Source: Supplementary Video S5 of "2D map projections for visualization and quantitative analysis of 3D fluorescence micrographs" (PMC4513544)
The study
The authors present software that unfolds the surface signal of a fluorescence image stack onto one connected 2D map, as cartographers do with the globe, and test it on vesicles, yeast and mammalian cells, including live time series.

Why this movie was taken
It is the paper's fluorescence loss in photobleaching (FLIP) example. In FLIP one area is bleached repeatedly while fluorescence is followed elsewhere. Left: elliptical map projection (apparently Mollweide) of the stack's surface signal. Right: an image of the cell, apparently a single optical section. The white outline marks the same selected region in both views, presumably the bleached area. Colours are a rainbow intensity scale (purple/blue low, red high), not different markers. Labels read Prebleach or Bleach; the clock runs from -2 s to 112 s, about 1 s per frame. The available text does not state the cell type (the paper uses mammalian and yeast cells for such experiments) or the fluorescent protein. No scale bar.

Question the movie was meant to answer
How does fluorescence across the surface, inside and outside the selected region, behave over time during bleaching, and how does the map view compare with the view on the right?

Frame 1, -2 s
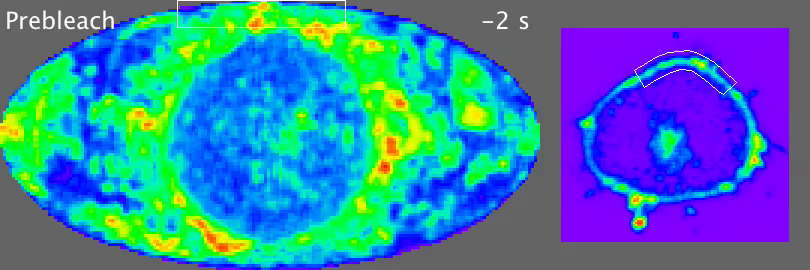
The label sits mostly in this cell's plasma membrane, which appears in section as a thin closed ring around a nearly dark interior, so little of it is free in the cytosol. A central cluster and scattered puncta hold the rest. They are probably endosomes or Golgi membranes carrying the protein to or from the surface, although no marker here identifies them. The hot spots on the rim, including a round body joined to it by a short neck, are probably membrane folds, protrusions or a bleb, where stacked membrane raises the signal without necessarily concentrating the protein.

The unfolded surface is patchy, with a dim, sharply bounded disc surrounded by a brighter belt. The disc may be the flattened face attached to the substrate, but membrane seen face-on also looks dimmer than membrane seen edge-on, so this need not mean less protein.

In other cells, many membrane proteins and lipids diffuse laterally within the bilayer. FLIP tests this: repeated bleaching of the outlined arc should drain connected membrane as labelled molecules wander in, while immobile or separate pools should stay bright.

For now the cell is in its prebleach state. The outlined arc is as continuous and bright as neighbouring membrane, which gives the baseline for any later loss.

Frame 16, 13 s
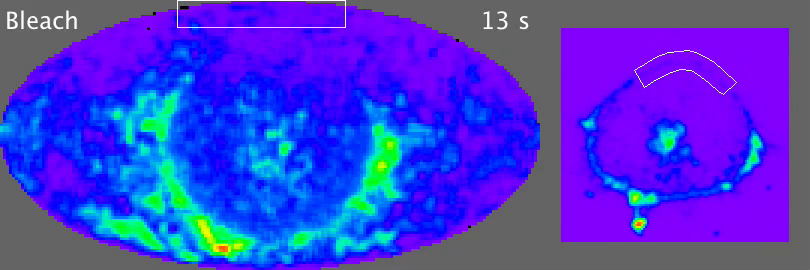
The cell's plasma membrane is now draining into the bleached arc, which shows that much of the labelled protein is mobile. The first bleach takes the arc to about 15% of its starting brightness by 1 s. It then partly refills, to about 30% by 3 s, before the next drop at 4 s, and this three-second cycle of loss and refill repeats with smaller peaks. Between bleaches the arc and its flanks brighten while the opposite rim does not, as expected if labelled molecules diffuse in from connected membrane. In other work fluorescent proteins can also recover from a reversible dark state (PMC4169462), but that alone would not drain the distant rim.

The flanks fall by more than half in the first bleach frame, probably through stray light as well as fast diffusion. The loss then spreads: by 13 s the membrane beside the arc keeps roughly a fifth of its label and the opposite rim about 60%. On the unfolded surface, the side of the disc and belt nearest the arc empties first.

The lateral hot spots lose the same share as the plain rim at that distance, so their protein exchanges with it. The central cluster's bright core dims only about 10%, while its faint fringe thins more, perhaps as out-of-focus surface signal is lost. The necked body loses less than 10%, so imaging bleaching is small so far.

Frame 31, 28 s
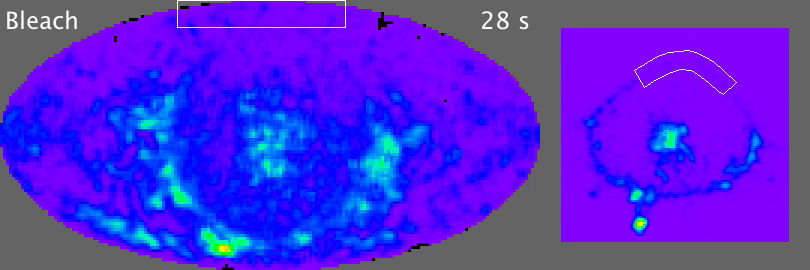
The plasma membrane keeps losing label to the bleached arc, and the depletion has now reached its far side. The rim there was continuous at 13 s, thins steadily and is a broken row of faint spots by 28 s, falling from about 60% to 35% of its prebleach brightness. It lags the membrane beside the arc, as expected if the remaining labelled molecules must diffuse farther to be bleached.

The belt's hot spots shrink without vanishing, but they lose the same fraction as the plain rim around them, down to about 30%. They look longer-lived mainly because they started brighter. Their protein is therefore largely exchangeable, and nothing here marks them as a slower pool; membrane folds seen edge-on would behave this way.

The necked body now dims by about an eighth while the membrane at its base loses nearly half, so exchange through the neck is probably slow. The central cluster's core also dims by about an eighth, far less than the surface, which fits a mostly separate internal pool with some imaging bleaching or focal shift. On the map, a patch in mid-disc persists as the surrounding membrane fades. It is probably this pool showing through, rather than immobile surface protein.

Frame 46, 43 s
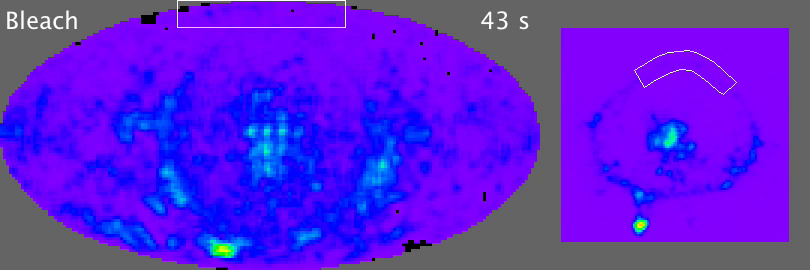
The plasma membrane goes on emptying at an unchanged fractional pace. Between 28 and 43 s the far rim again loses about half of what was left, from about 35% to 18% of its prebleach brightness, which matches a half-time near 15 s. Less is lost in absolute terms only because less remains. The belt's hot spots keep their places and fade in step with the rim, from about 30% to 17%. A shared exponential decline is what one connected, mobile pool draining into a small sink should show, so the hot spots need not trap protein; they are probably folded or edge-on membrane.

The protruding body now separates from its base. The membrane where its neck meets the cell loses roughly half its remaining label, while the body itself loses only about 5% and remains the brightest structure. That strengthens the idea of a narrow neck restricting exchange, although extra membrane packed into the body would also prolong its signal.

The central cluster stays about as bright while changing outline, and small puncta nearby shift between frames, as expected of moving internal membranes. The map's mid-disc patch persists with it, now rivalling the fading belt. Little bleached protein appears to be swapped between surface and interior within these 15 s.

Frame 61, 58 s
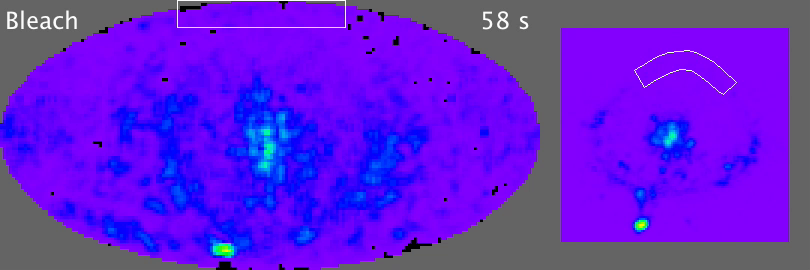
The plasma membrane is close to drained of mobile label: between 43 and 58 s the far rim halves again, to about 9% of its prebleach brightness, and becomes barely visible. The belt's last hot spots dim and break up in step with it, to about 8%, without a new front. This common pace argues that they empty with the surrounding membrane rather than releasing protein more slowly from folds or clusters.

The protruding body loses only about 7% while the membrane at its base dims further. With so little label left at the base, free exchange should empty the body quickly. Its near-steady signal therefore suggests that the neck limits escape or that much of its protein is held inside, perhaps in packed membrane. In dendritic spines, a thin neck similarly restricts membrane proteins, through both its shape and its internal structure (PMC4739495). Because body and rim are imaged alike, the body's small loss also shows that imaging bleaching explains little of the rim's decline.

The central cluster dims slightly in section, by about a tenth, and flickers, so the internal pool still shows no clear drain toward the surface. The mid-disc patch now outshines the belt on the map. If it is this pool showing through, counting it as surface signal would understate how depleted the membrane is.

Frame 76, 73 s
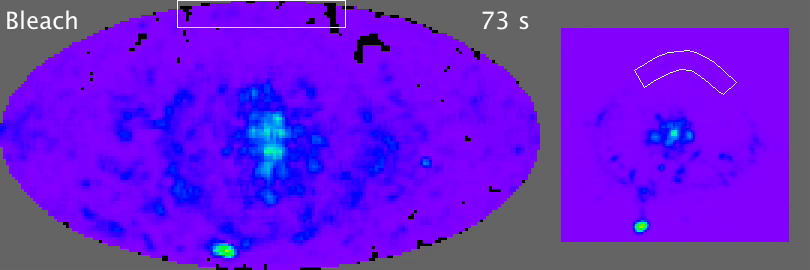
The plasma membrane gives up about half of its last label again between 58 and 73 s, leaving the far rim near 5% of its prebleach brightness. The belt's hot spots on the flank away from the necked body fade to faint specks, roughly in place and to the same 4-5%. They therefore look like part of the same mobile surface pool, neither permanently immobile nor clearly delayed.

At the protruding body, the neck and its base fade almost to background while the body loses about a seventh. This slow decline suggests a leak through the neck, or imaging bleaching, rather than proving a fully sealed compartment.

The central cluster persists but dims in section by nearly a fifth, and it spreads into a looser outline. The map's mid-disc patch does not fade with it, so some of its membranes are probably leaving the focal plane, with some imaging bleaching possible. Several small puncta between cluster and rim persist and shift position. They are probably vesicles whose cargo exchanges little with the surface on this timescale. The cell's remaining signal is thus increasingly internal or held in the body.

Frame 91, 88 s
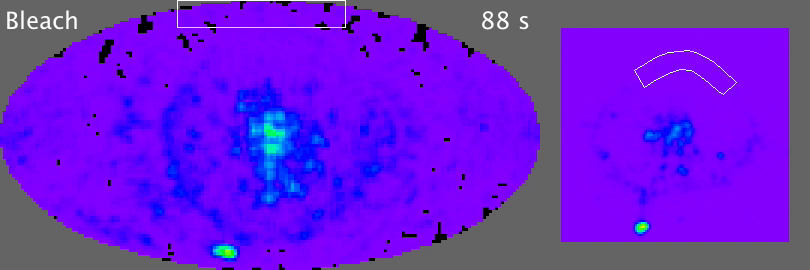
The cell approaches a plateau: its plasma membrane has little mobile label left to lose, and most of the remaining signal sits in the central cluster and the protruding body. Between 73 and 88 s the far rim falls from about 5% to 3% of its prebleach brightness, so the surface is still emptying, only too faintly to see easily. The bleached arc still brightens slightly between bleaches and drops after them, which suggests that a trickle of labelled protein keeps arriving.

The body stays about as bright above its almost empty neck. This favours strongly restricted exchange over a steady leak, and it also suggests that imaging bleaching is slight in this interval.

The central cluster keeps changing outline and dims by nearly a fifth in section, yet the map's mid-disc patch remains at least as bright. Its membranes are therefore probably shifting through the focal plane rather than losing label. Nearby puncta also change position, as moving vesicles would.

The surface shows no visible refilling from this internal pool. Delivery is probably slow, although continued bleaching would also hide a small supply.

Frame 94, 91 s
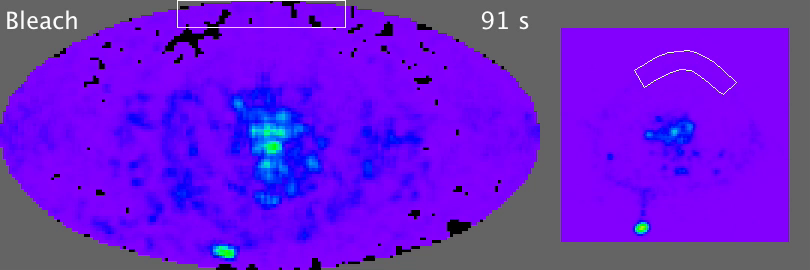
The cell stays on its plateau: over these 3 s its plasma membrane shows no further loss or refilling beyond frame-to-frame flicker. The protruding body keeps its brightness above its faint neck, as expected if exchange through the neck is strongly restricted.

The central cluster changes outline and its brightest point shifts from second to second, but its overall signal holds, which supports membranes moving through focus rather than losing label. One small punctum just inside the rim stays put until 90 s, then lies slightly deeper by 91 s. It is probably a vesicle, but so short a step could be random motion and does not establish inward transport.

On the map, the disc's edge persists as a faint curved trace in every frame, so the membrane there is not completely empty. It may hold a little slow or immobile protein, or simply be seen more edge-on. The flickering black gaps are probably samples without measurable signal, not holes in the membrane.

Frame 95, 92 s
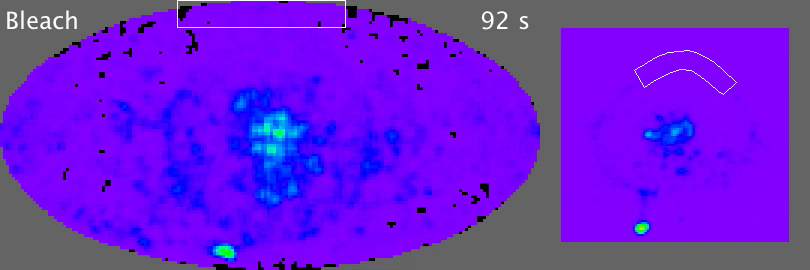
The cell stays on its plateau: in this one second its plasma membrane neither drains further nor refills beyond flicker. The protruding body holds its brightness above its faint neck, and the central cluster keeps its overall signal while its brightest points rearrange, so neither pool visibly exchanges with the surface.

On the map, the disc's curved edge stays in place while the faint specks beyond it form a different pattern. The edge is therefore probably a real cell feature with a little remaining label. The specks are more likely noise from very few remaining fluorophores, perhaps with some vesicles moving beneath the membrane, than a fixed population of surface clusters.

The small punctum just inside the rim, which seemed to step deeper by 91 s, can no longer be made out in section. If it is a vesicle, it probably left the focal plane, which further weakens any case for directed inward transport.

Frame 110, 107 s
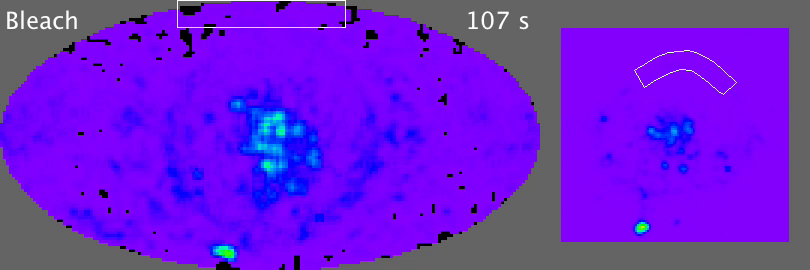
The cell stays near its plateau, with its remaining label held in the internal pool and the protruding body while the plasma membrane shows no net refilling. The rim still creeps down, from about 3% to 2% of its prebleach brightness between 92 and 107 s, and the bleached arc still brightens very slightly before each new bleach. A trace of mobile label is therefore probably still reaching it. The body stays about as bright above its barely visible neck, so its restricted exchange has lasted another 15 s.

The central cluster keeps its signal on the map while dimming slightly in section, where its outline breaks into separate lobes, as a group of endosomes or Golgi elements might. Two puncta beside it hold their places through most of the interval, flickering in brightness, so they are probably vesicles or small endosomes that move little. Others near the rim stand out only from about 106 s, probably as vesicles moving into focus; nothing shows them fusing with the surface.

The disc's edge fades gradually, by roughly a fifth, but remains traceable at 107 s. Its label may be slowly exchanging or bleaching under the imaging light, so it need not be permanently immobile.

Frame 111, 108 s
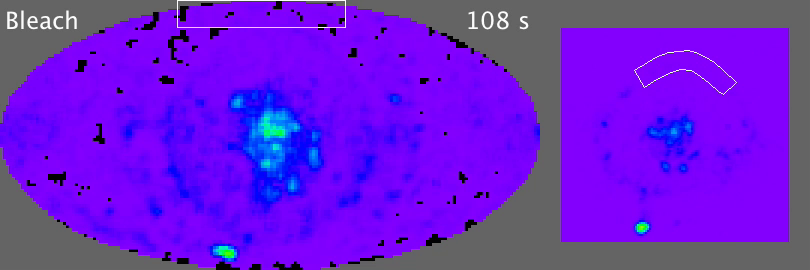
The cell stays on its plateau: in this one second its plasma membrane shows no drain or refilling larger than flicker. The protruding body keeps its brightness above its faint neck. The central cluster keeps its overall signal while its brightest points rearrange, and the two puncta beside it hold their places, as slowly moving internal membranes would.

The puncta near the rim that stood out at 107 s behave differently from one another. One nearly vanishes, which is better explained by a small vesicle crossing the focal plane, or by noise from few fluorophores, than by fusion with the surface. The one on the opposite flank, on the side nearer the necked body, dims only partly and shifts a little along the rim away from the bleached arc. It is probably a vesicle making small movements near the membrane.

On the map, the disc's curved edge can again be followed on one flank, and a faint trace of rim shows in section, so a little slow or residual protein there remains possible.

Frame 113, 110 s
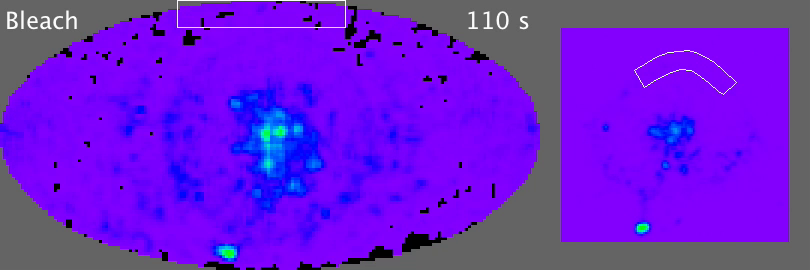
The cell stays on its plateau: over these 2 s its plasma membrane neither drains nor refills beyond flicker. The protruding body keeps its brightness while a faint trace of its neck comes and goes. The neck is thus nearly, but perhaps not completely, empty, and any exchange through it is too small to see here.

The central cluster holds its overall signal as its brightest points rearrange. Of the two puncta beside it, one holds its place, while the other drops to about half its brightness at 109 s and partly returns at the same place by 110 s. That fits a vesicle bobbing through the focal plane, or noise from few fluorophores, better than fusion or bleaching.

The small punctum on the flank, near the former rim, stays visible in all three frames and creeps slightly farther along the rim from the bleached arc, continuing its drift of the previous second. It is therefore more persistent than a passing flicker, probably a vesicle or small cluster moving slowly near the membrane.

On the map, the disc's edge remains traceable but broken on one flank, consistent with a little residual label there.

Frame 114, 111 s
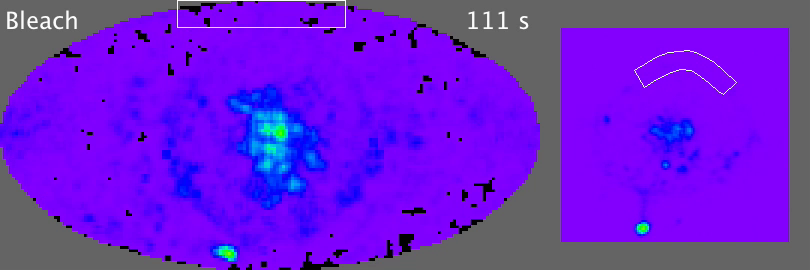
The cell stays on its plateau: in this one second its plasma membrane shows neither drain nor refilling beyond flicker. The protruding body remains bright, and its neck can be followed as a thin, faint line back toward the cell. That supports a membrane link retaining a little label, although the trace has come and gone before and does not show protein passing through it.

The central cluster keeps its overall signal while its outline changes, and the brighter punctum beside it holds its place, as expected of an internal pool separate from the surface.

The flank punctum reverses its slow drift: it now lies nearer the bleached arc, close to where it was at 107 s, and is somewhat fainter. Such back-and-forth movement fits a vesicle or small cluster wandering near the membrane better than directed transport or firm tethering, though a different punctum coming into focus would look the same.

On the map, parts of the disc's edge persist while the specks beyond it rearrange, again separating residual label at a real cell feature from mostly noise.

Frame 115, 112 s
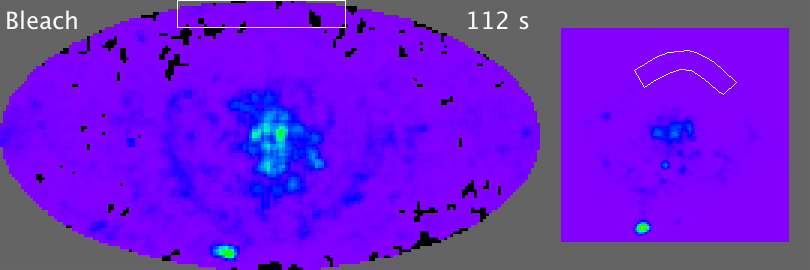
The cell ends the movie on its plateau: in this last second its plasma membrane neither drains nor refills beyond flicker. The protruding body stays bright while the line along its neck breaks into a faint spot near the cell, so the neck holds too little label to tell whether any protein passes through it.

The central cluster changes outline but keeps its signal within flicker, as expected of a pool separate from the surface. The brighter punctum beside it stays in place. The one on the flank takes another small step toward the bleached arc, back to about where it first stood out near 106 s. Having drifted one way and then returned, it gives no evidence of directed transport.

On the map, the disc's edge forms a more continuous faint curve on one flank, again suggesting a real cell feature with a little residual label. A single speck beyond it appears where none was at 111 s, as expected of noise or a passing vesicle.

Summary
This cell carries its labelled protein mainly in the plasma membrane, with a smaller pool in a central cluster and scattered puncta, probably endosomes or Golgi. Before bleaching (-2 to 0 s) the rim is continuous. The first bleach takes the outlined arc to about 15% of its brightness by 1 s. The arc then refills to about 30% by 3 s and drops again, and this three-second cycle repeats with shrinking peaks, as expected if mobile protein diffuses in between bleaches. By 13 s the flanking membrane keeps roughly a fifth of its label and the far rim about 60%. The far rim then halves about every 15 s, to 35% at 28 s, 18% at 43 s, 9% at 58 s and 5% at 73 s, and bright patches lose the same fraction. From about 88 to 112 s the surface is nearly dark and does not visibly refill, though it still creeps from about 3% to 2%. The central cluster dims in section but stays prominent on the map. A protruding body on a thin neck loses just under half its signal over the whole movie, so it probably exchanges slowly with the rest of the surface.

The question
Mostly answered for order and timing. Fluorescence falls first inside the selected region (1 s), then beside it, then on the far side (13 to 28 s), after which the far membrane declines together. Most surface label is therefore mobile and connected. Both views agree on this order. The map adds the belt and disc outside the section, showing that the drain is cell-wide. The section better separates rim, neck and interior: the map's mid-disc patch is probably internal signal projected onto the surface. The body's loss of just under half limits how much imaging bleaching can explain, against the far rim's loss of about 98%. Stray light probably adds to the abrupt early loss beside the arc. Intensities are read from a display scale, and without a scale bar or an unbleached control cell a diffusion rate cannot be measured.

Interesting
1. The protruding body stays bright above a nearly empty neck (58 to 112 s). The neck may restrict diffusion, as spine necks do (PMC4739495), or the body may hold packed or enclosed membrane. Slow exchange is fairly certain; its cause is not. Bleaching the body alone and watching for refilling, with electron microscopy of the neck, would test this.

2. The lateral hot spots seem to outlast nearby membrane, but they fade with the same half-time, about 16 s. They only start brighter, so they are probably folded or edge-on membrane sharing one mobile pool, not traps. I am fairly confident. A second membrane dye and single-molecule tracking would test this.

3. The central cluster keeps label while the surface empties. In section it falls to roughly a third of its peak brightness, whereas the map's mid-disc patch stays steady from about 28 s. Movement of the cluster out of the section could explain both, but the patch might be a different pool. Traffic between interior and surface looks slow, although bleaching could hide a small supply. Full stacks over time, endosome and Golgi markers, and bleaching the cluster itself would test this.

